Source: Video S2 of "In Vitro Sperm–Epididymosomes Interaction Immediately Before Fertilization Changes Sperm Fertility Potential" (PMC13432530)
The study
The authors isolate epididymosomes (epEVs, small extracellular vesicles of roughly 100 nm) from the cauda epididymal fluid of bulls, incubate them in vitro with frozen-thawed bull sperm from the same segment, and test what this does to the sperm and to embryos made with them by IVF.

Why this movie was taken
To watch sperm and epEVs together live. Thawed, selected cauda epididymal sperm were mixed with epEVs at 1,000 epEVs per sperm in Talp-Sperm medium, and 5 µl was placed on glass under a coverslip. Blue is Hoechst 33342 (sperm DNA); green is PKH67, a membrane dye used to label the epEVs; the grey transmitted-light background shows whole cells. Single panel, Leica Thunder fluorescence microscope, 63× objective. The methods give 4-s intervals, in consecutive 15-min videos over 3 h; no clock is printed, and which part of the 3 h this file covers is not stated. Scale bar 10 µm.

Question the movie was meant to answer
How do the labelled epEVs and the sperm behave relative to each other over time?

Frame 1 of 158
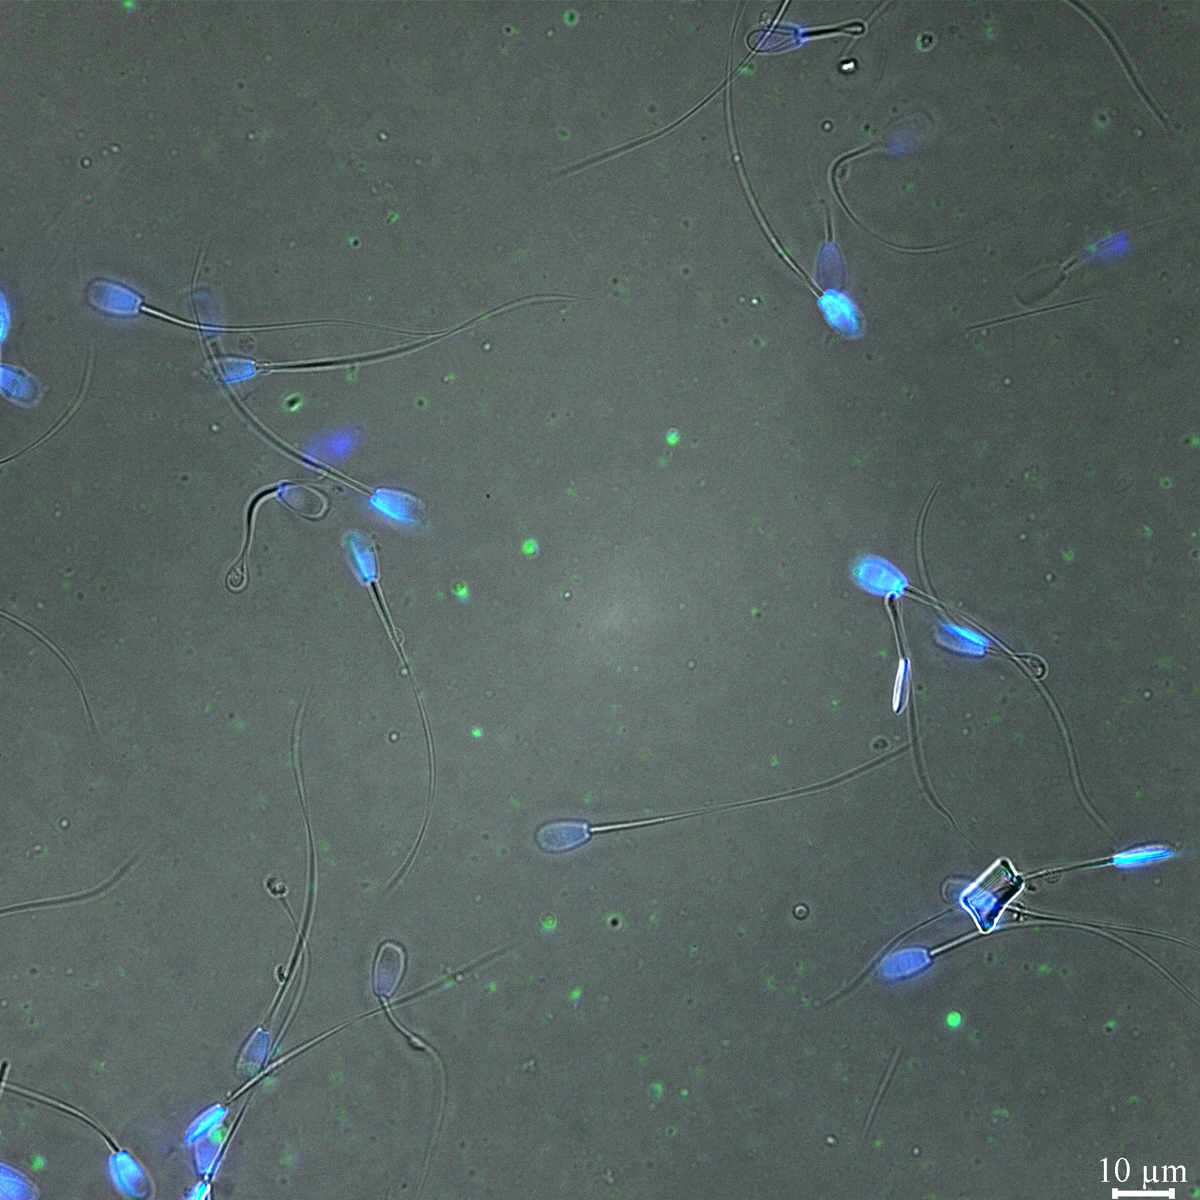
Bull sperm from the cauda epididymis are mixed here with vesicles from the same segment. Each sperm has a flat, paddle-shaped head packed with condensed, transcriptionally silent DNA, a mitochondria-rich midpiece and a long flagellum. Because it can make almost no new protein, it matures by acquiring molecules from its surroundings. In the epididymis, epithelial cells release epEVs carrying proteins, lipids and small RNAs, and other work shows that these can bind sperm and transfer cargo. The experiment asks whether added epEVs meet, attach to or stay with sperm, and where on the cell.

At this moment most PKH67 signal lies free in the medium, as scattered spots between the cells. A few spots overlap heads, notably in the lower-left cluster, but one projected image cannot separate binding from chance overlap. Single 100-nm vesicles cannot be sized optically, so the largest spots are probably vesicle clusters or dye aggregates.

The sperm are a mixed population. Hoechst staining ranges from strong to nearly absent, probably reflecting uneven dye entry as well as head orientation and focus. Several tails are folded or coiled, consistent with freeze–thaw or osmotic damage. Many flagella are sharply resolved along their length, suggesting little vigorous beating, though motility needs later frames.

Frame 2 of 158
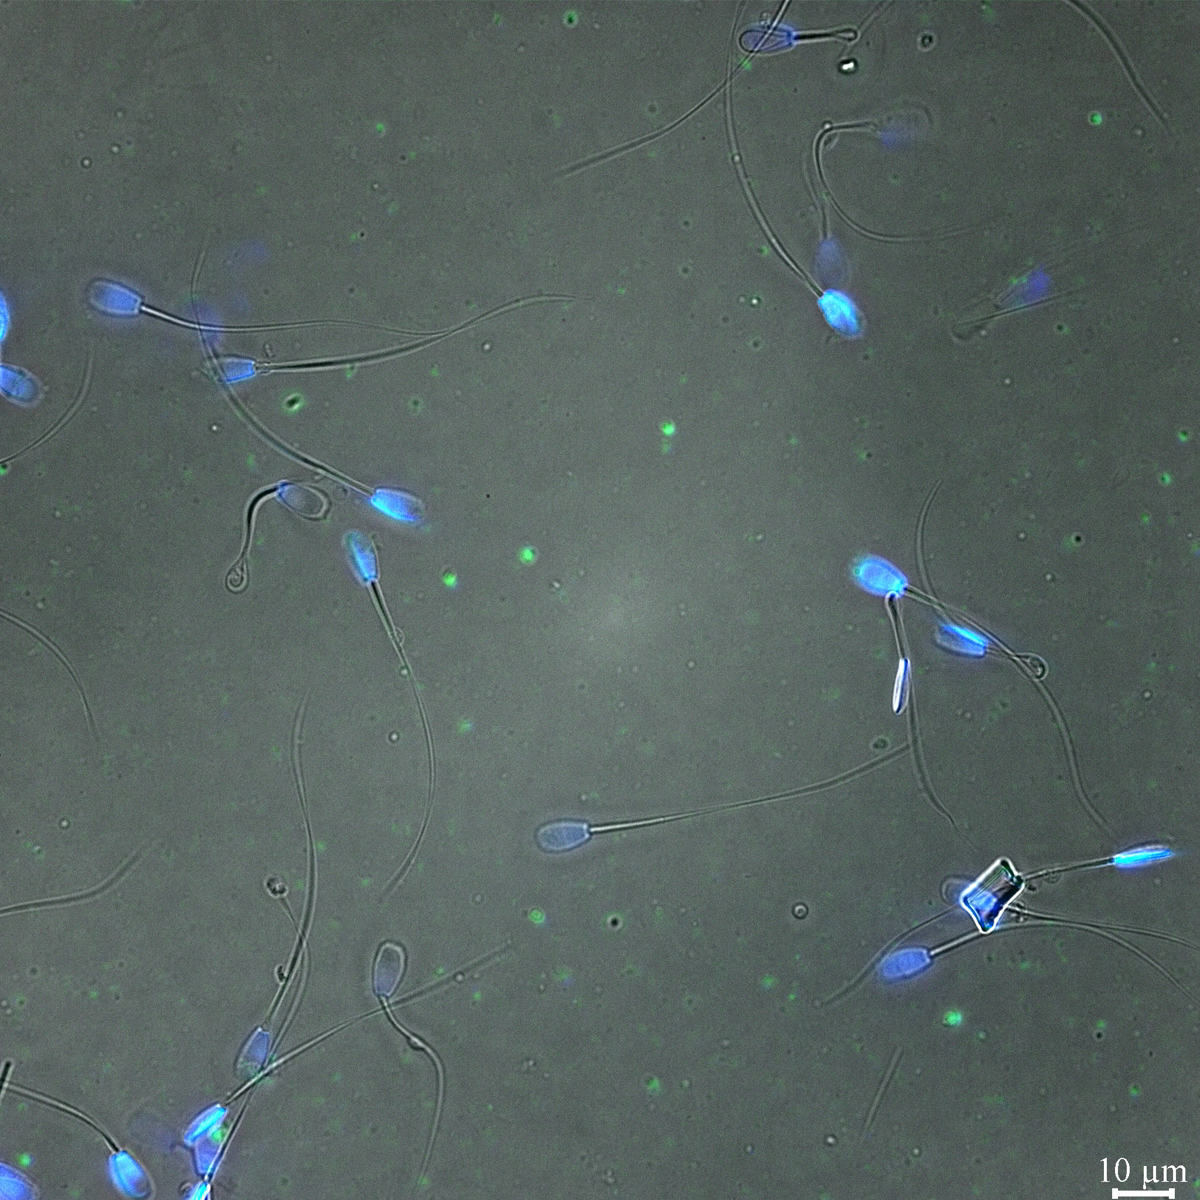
A few sperm are still actively moving, while most stay fixed in place, probably stuck to the glass or immotile. The out-of-focus Hoechst-stained head beside the tail at centre-left has left its position, and faint DNA signal appears nearby, though I cannot say it is the same cell. At upper right, a sperm appears to have advanced head-first by roughly 14 µm. Its DNA signal sits apart from its head outline, probably because the channels were recorded one after another. Some of the unevenness I attributed to staining may therefore be motion. Nearby, a bent flagellum changes curvature, consistent with weak beating by a tethered cell.

Several free PKH67 spots shift about 1–2 µm, partly in a shared direction, suggesting drift plus Brownian motion. Single 100-nm vesicles would typically diffuse farther in 4 s, which supports clusters. The spot on the lower-left sperm cluster stays put, as attachment predicts, but some spots away from sperm also stay, so immobility alone does not show binding.

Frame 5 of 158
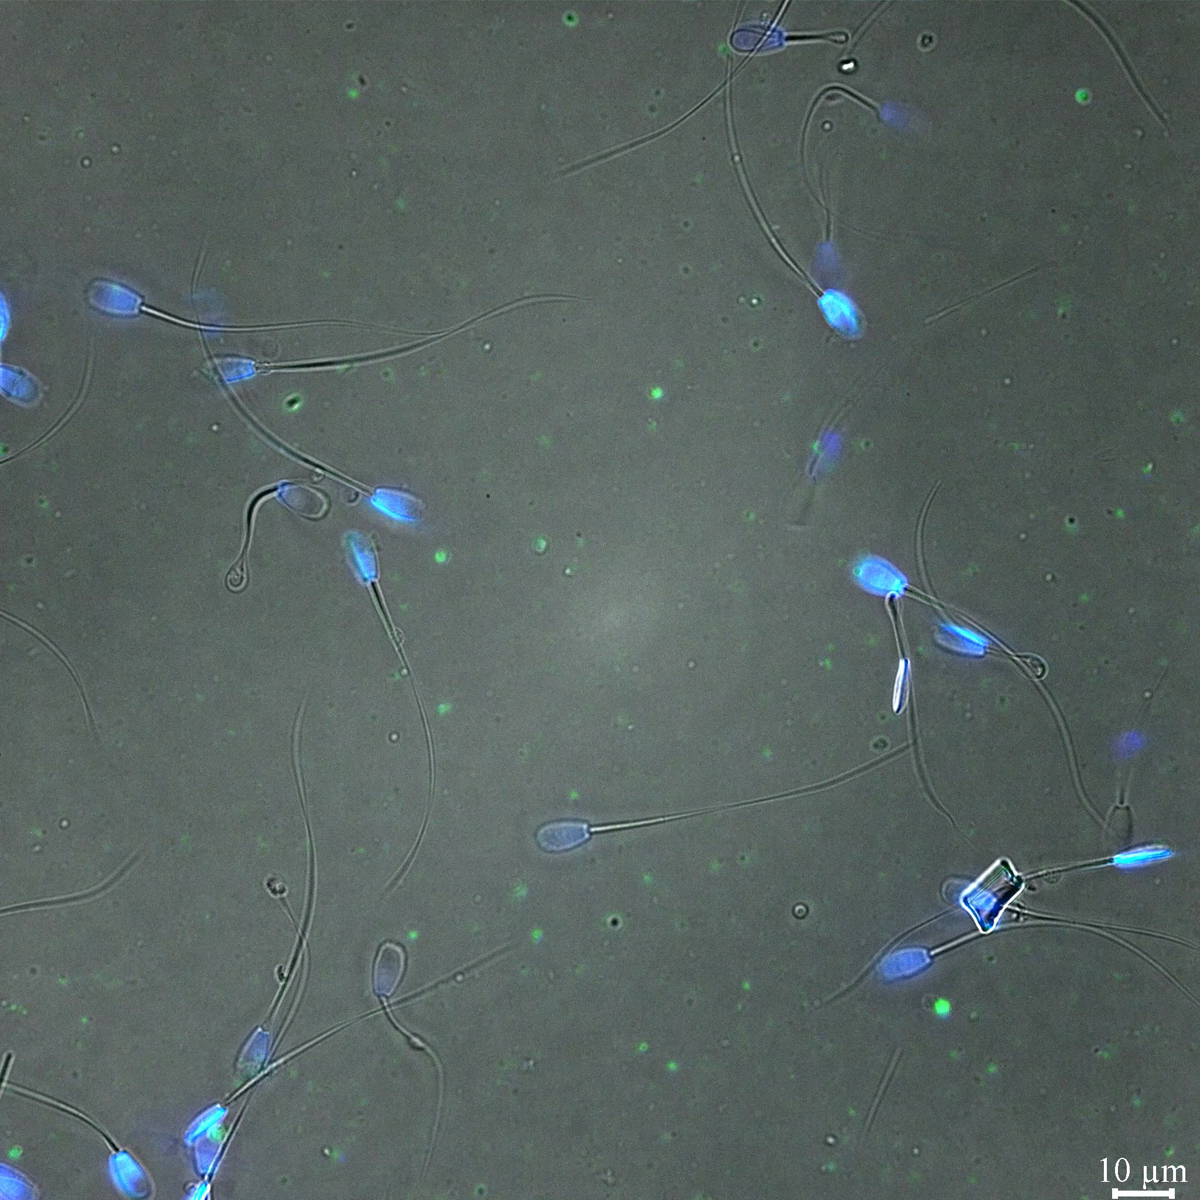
The swimming sperm at upper right is carrying PKH67 signal with it, the best evidence so far that epEVs or their aggregates bind a sperm. It travels head-first about 40 µm along a gently curving path, and some PKH67 signal stays beside its DNA at every step. Free spots drift only about 2–6 µm, mostly in another direction, so flow or repeated chance overlap is unlikely. The PKH67 signal lies slightly ahead of the DNA, as expected if both mark the moving head and the channels are recorded in sequence. It therefore cannot place the binding site, or show fusion or cargo delivery.

At the nominal interval this is 3–4 µm/s, far slower than vigorous bull sperm, probably reflecting freeze–thaw damage or drag near the glass. A second swimmer arrives at lower right, without clear PKH67 signal. The tethered sperm at upper right rebends its flagellum without advancing, so its motor still works. The spot on the lower-left cluster holds its position.

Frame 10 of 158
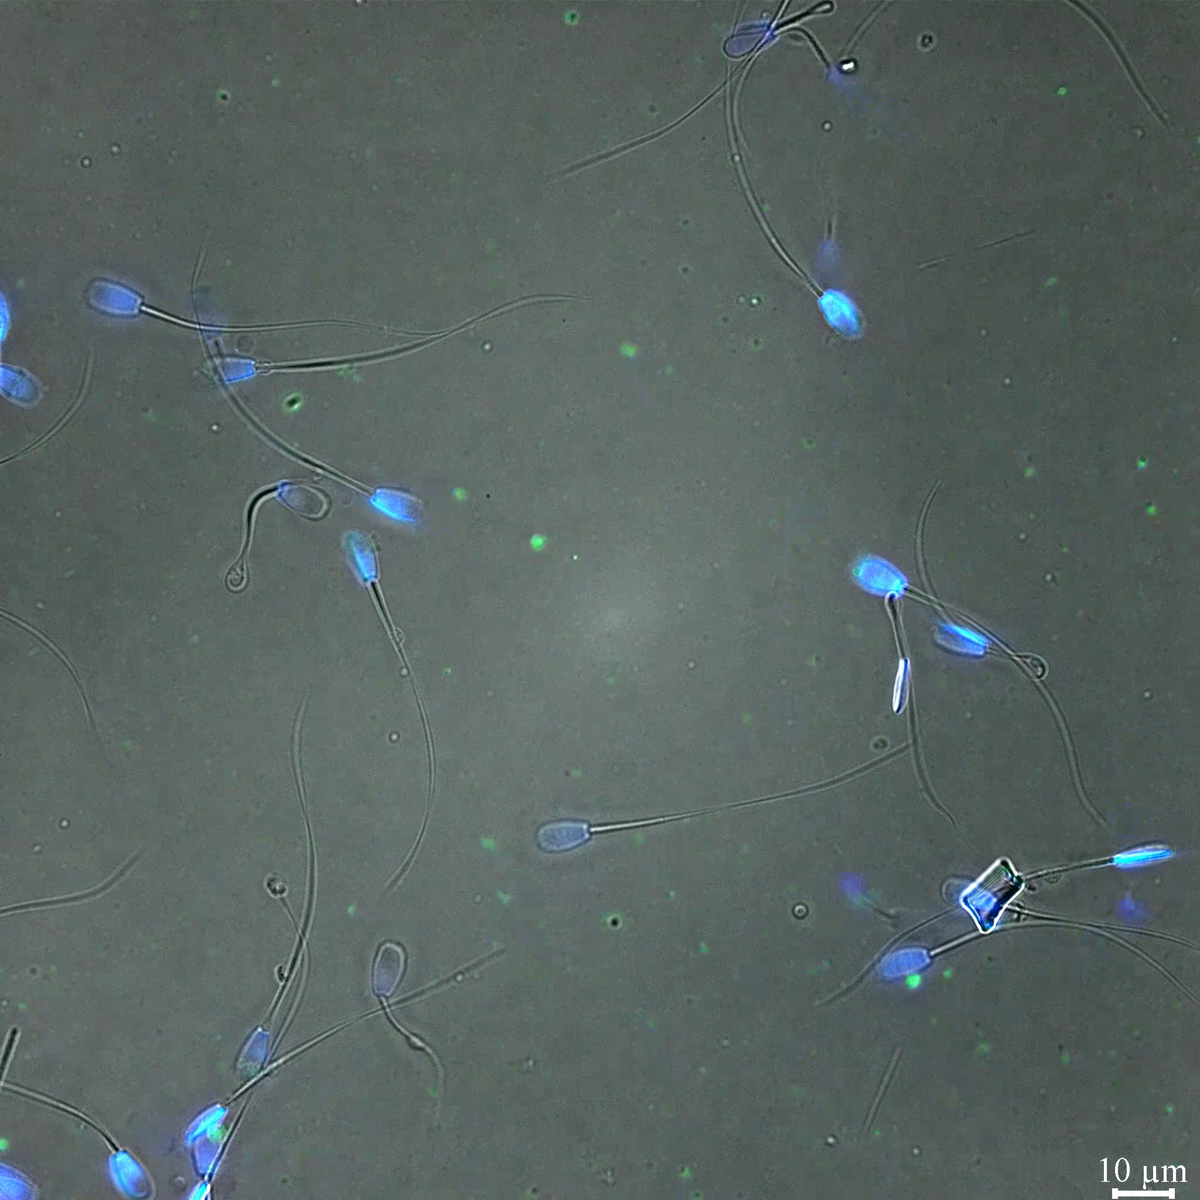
The PKH67-carrying sperm keeps its cargo as it swims another 75 µm or so, which strengthens the case for attachment over chance overlap. Its path bends smoothly at a steady 3–4 µm/s by the nominal interval; an uneven flagellar beat or swimming near a surface probably explains the curve. PKH67 signal shows beside its DNA at several steps but is faint or unclear at others, perhaps because the head is out of focus.

The second swimmer advances about 30 µm, then nearly stops beside the tails of the lower-right group, consistent with contact or entanglement.

A bright PKH67 cluster drifts about 6–7 µm and now borders a stationary head in that group. Several free spots drift in a broadly similar direction, so flow could have delivered it; only its staying there would suggest binding.

One correction: the upper-right sperm I called tethered shifts its head about 10 µm while its flagellum rebends, so it is not firmly anchored at the head.

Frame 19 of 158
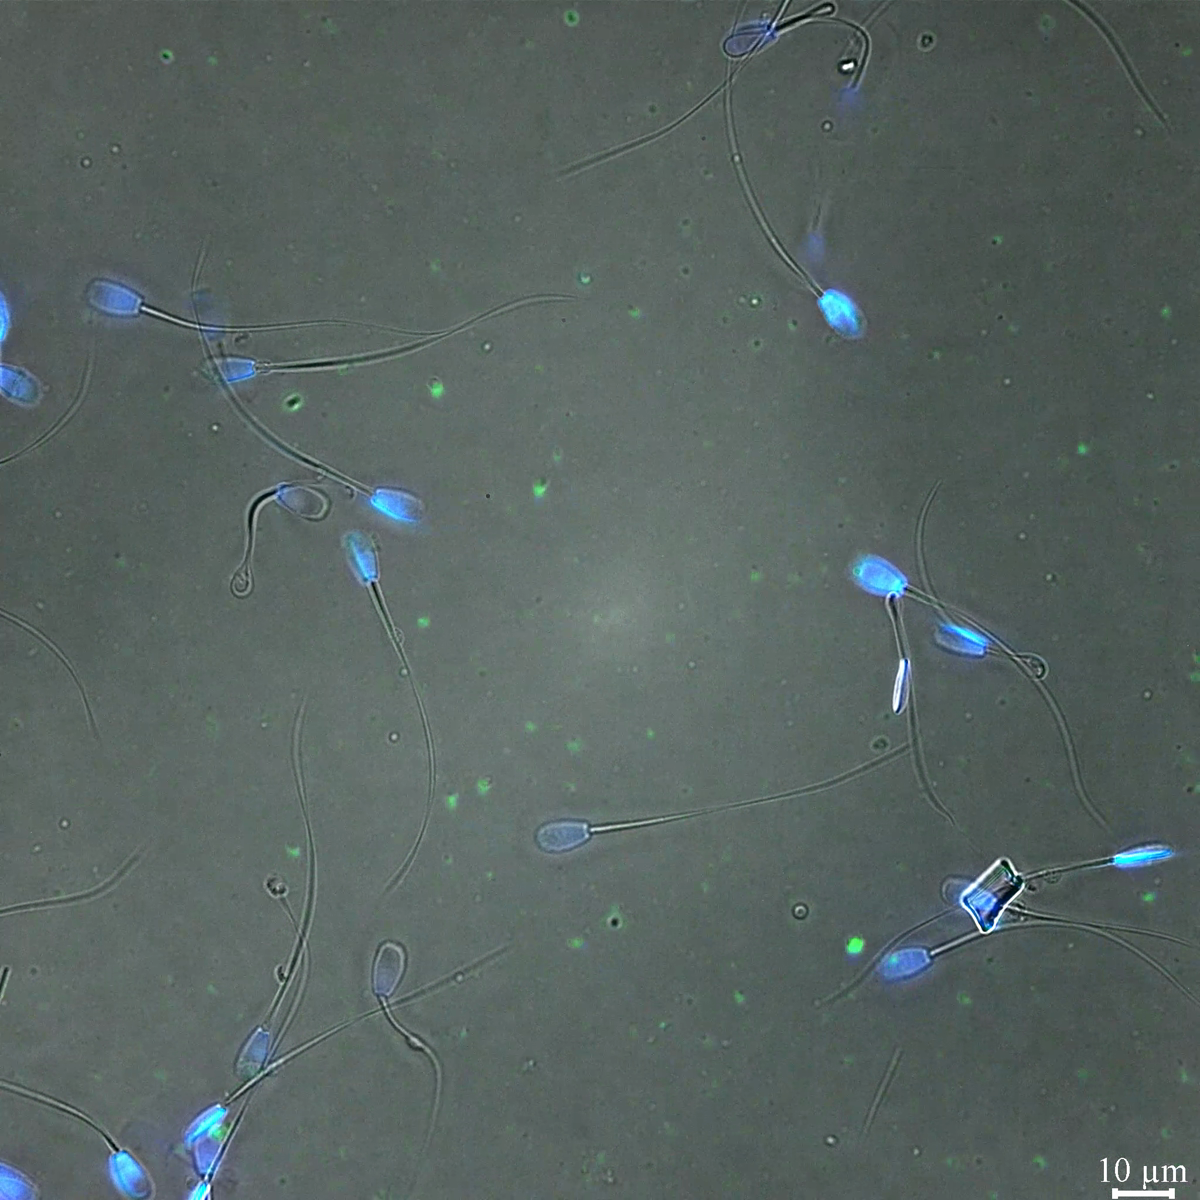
Contact between an epEV cluster and a sperm does not always lead to lasting attachment. The bright PKH67 cluster beside the stationary lower-right head moves across its image, lingers near its tip, then separates into open medium, about 9 µm from the head centre, within roughly 36 s. It either passed above or below the cell or touched it too weakly to stay. A smaller PKH67 spot now overlaps that head, but it may be passing too. By contrast, the spot on the lower-left cluster is still in place, as firmer attachment predicts.

The likely PKH67-carrying sperm swims past the lower-right group, covering about 45 µm in 12 s and keeping faint PKH67 signal near its DNA, so its binding withstands continued swimming. The swimmer that had nearly stopped there shifts slightly. Both then disappear from view, by leaving either the field or the focal plane, so lasting entanglement is uncertain. The upper-right sperm still rebends its flagellum and shifts its head only a few micrometres.

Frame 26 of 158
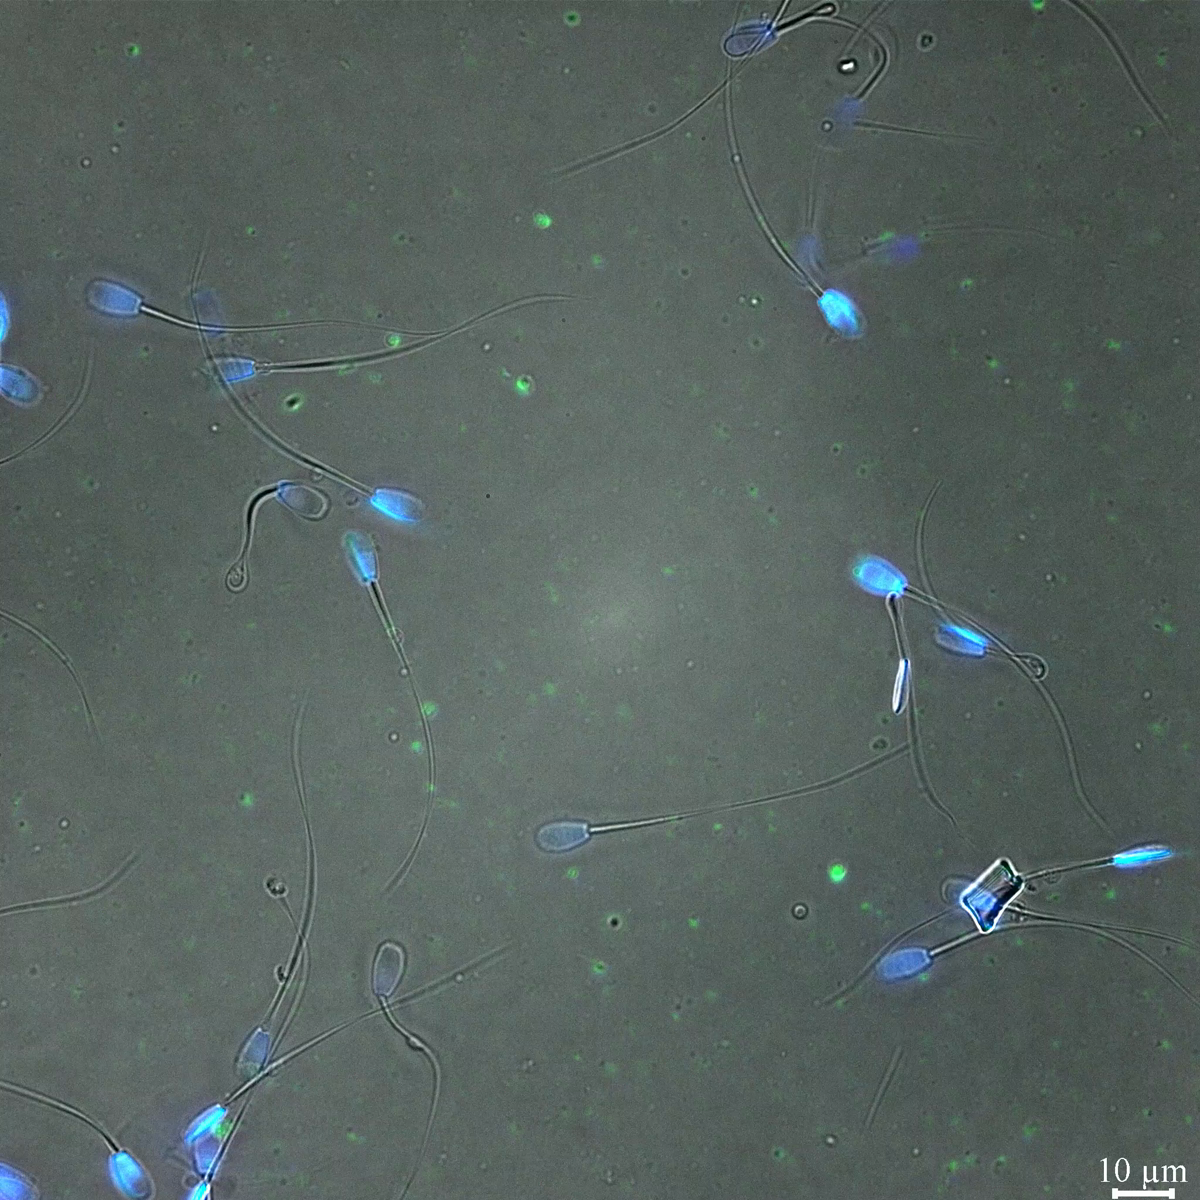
A sperm swims in from the right and probably carries PKH67 signal, as the earlier swimmer did; it could be that cell returning. It moves head-first about 45 µm in 12 s, again near 4 µm/s, and by the end PKH67 signal lies just ahead of its DNA. One caution applies to both sightings: recording the channels in sequence may reveal weak signal on a moving head that Hoechst hides on stationary ones. Bound epEVs remain likely, but dye transfer or autofluorescence could contribute.

Free PKH67 clusters mostly drift the same way, about 10–18 µm in 28 s, so flow rather than diffusion dominates their transport and brings them to immobile sperm. Two reach the flagellum of a central-left sperm, and at least one crosses its image without stopping. The bright cluster keeps moving away from the lower-right head, confirming that contact was transient. Against this flow, the spot on the lower-left sperm cluster stays put, strengthening the case for attachment there.

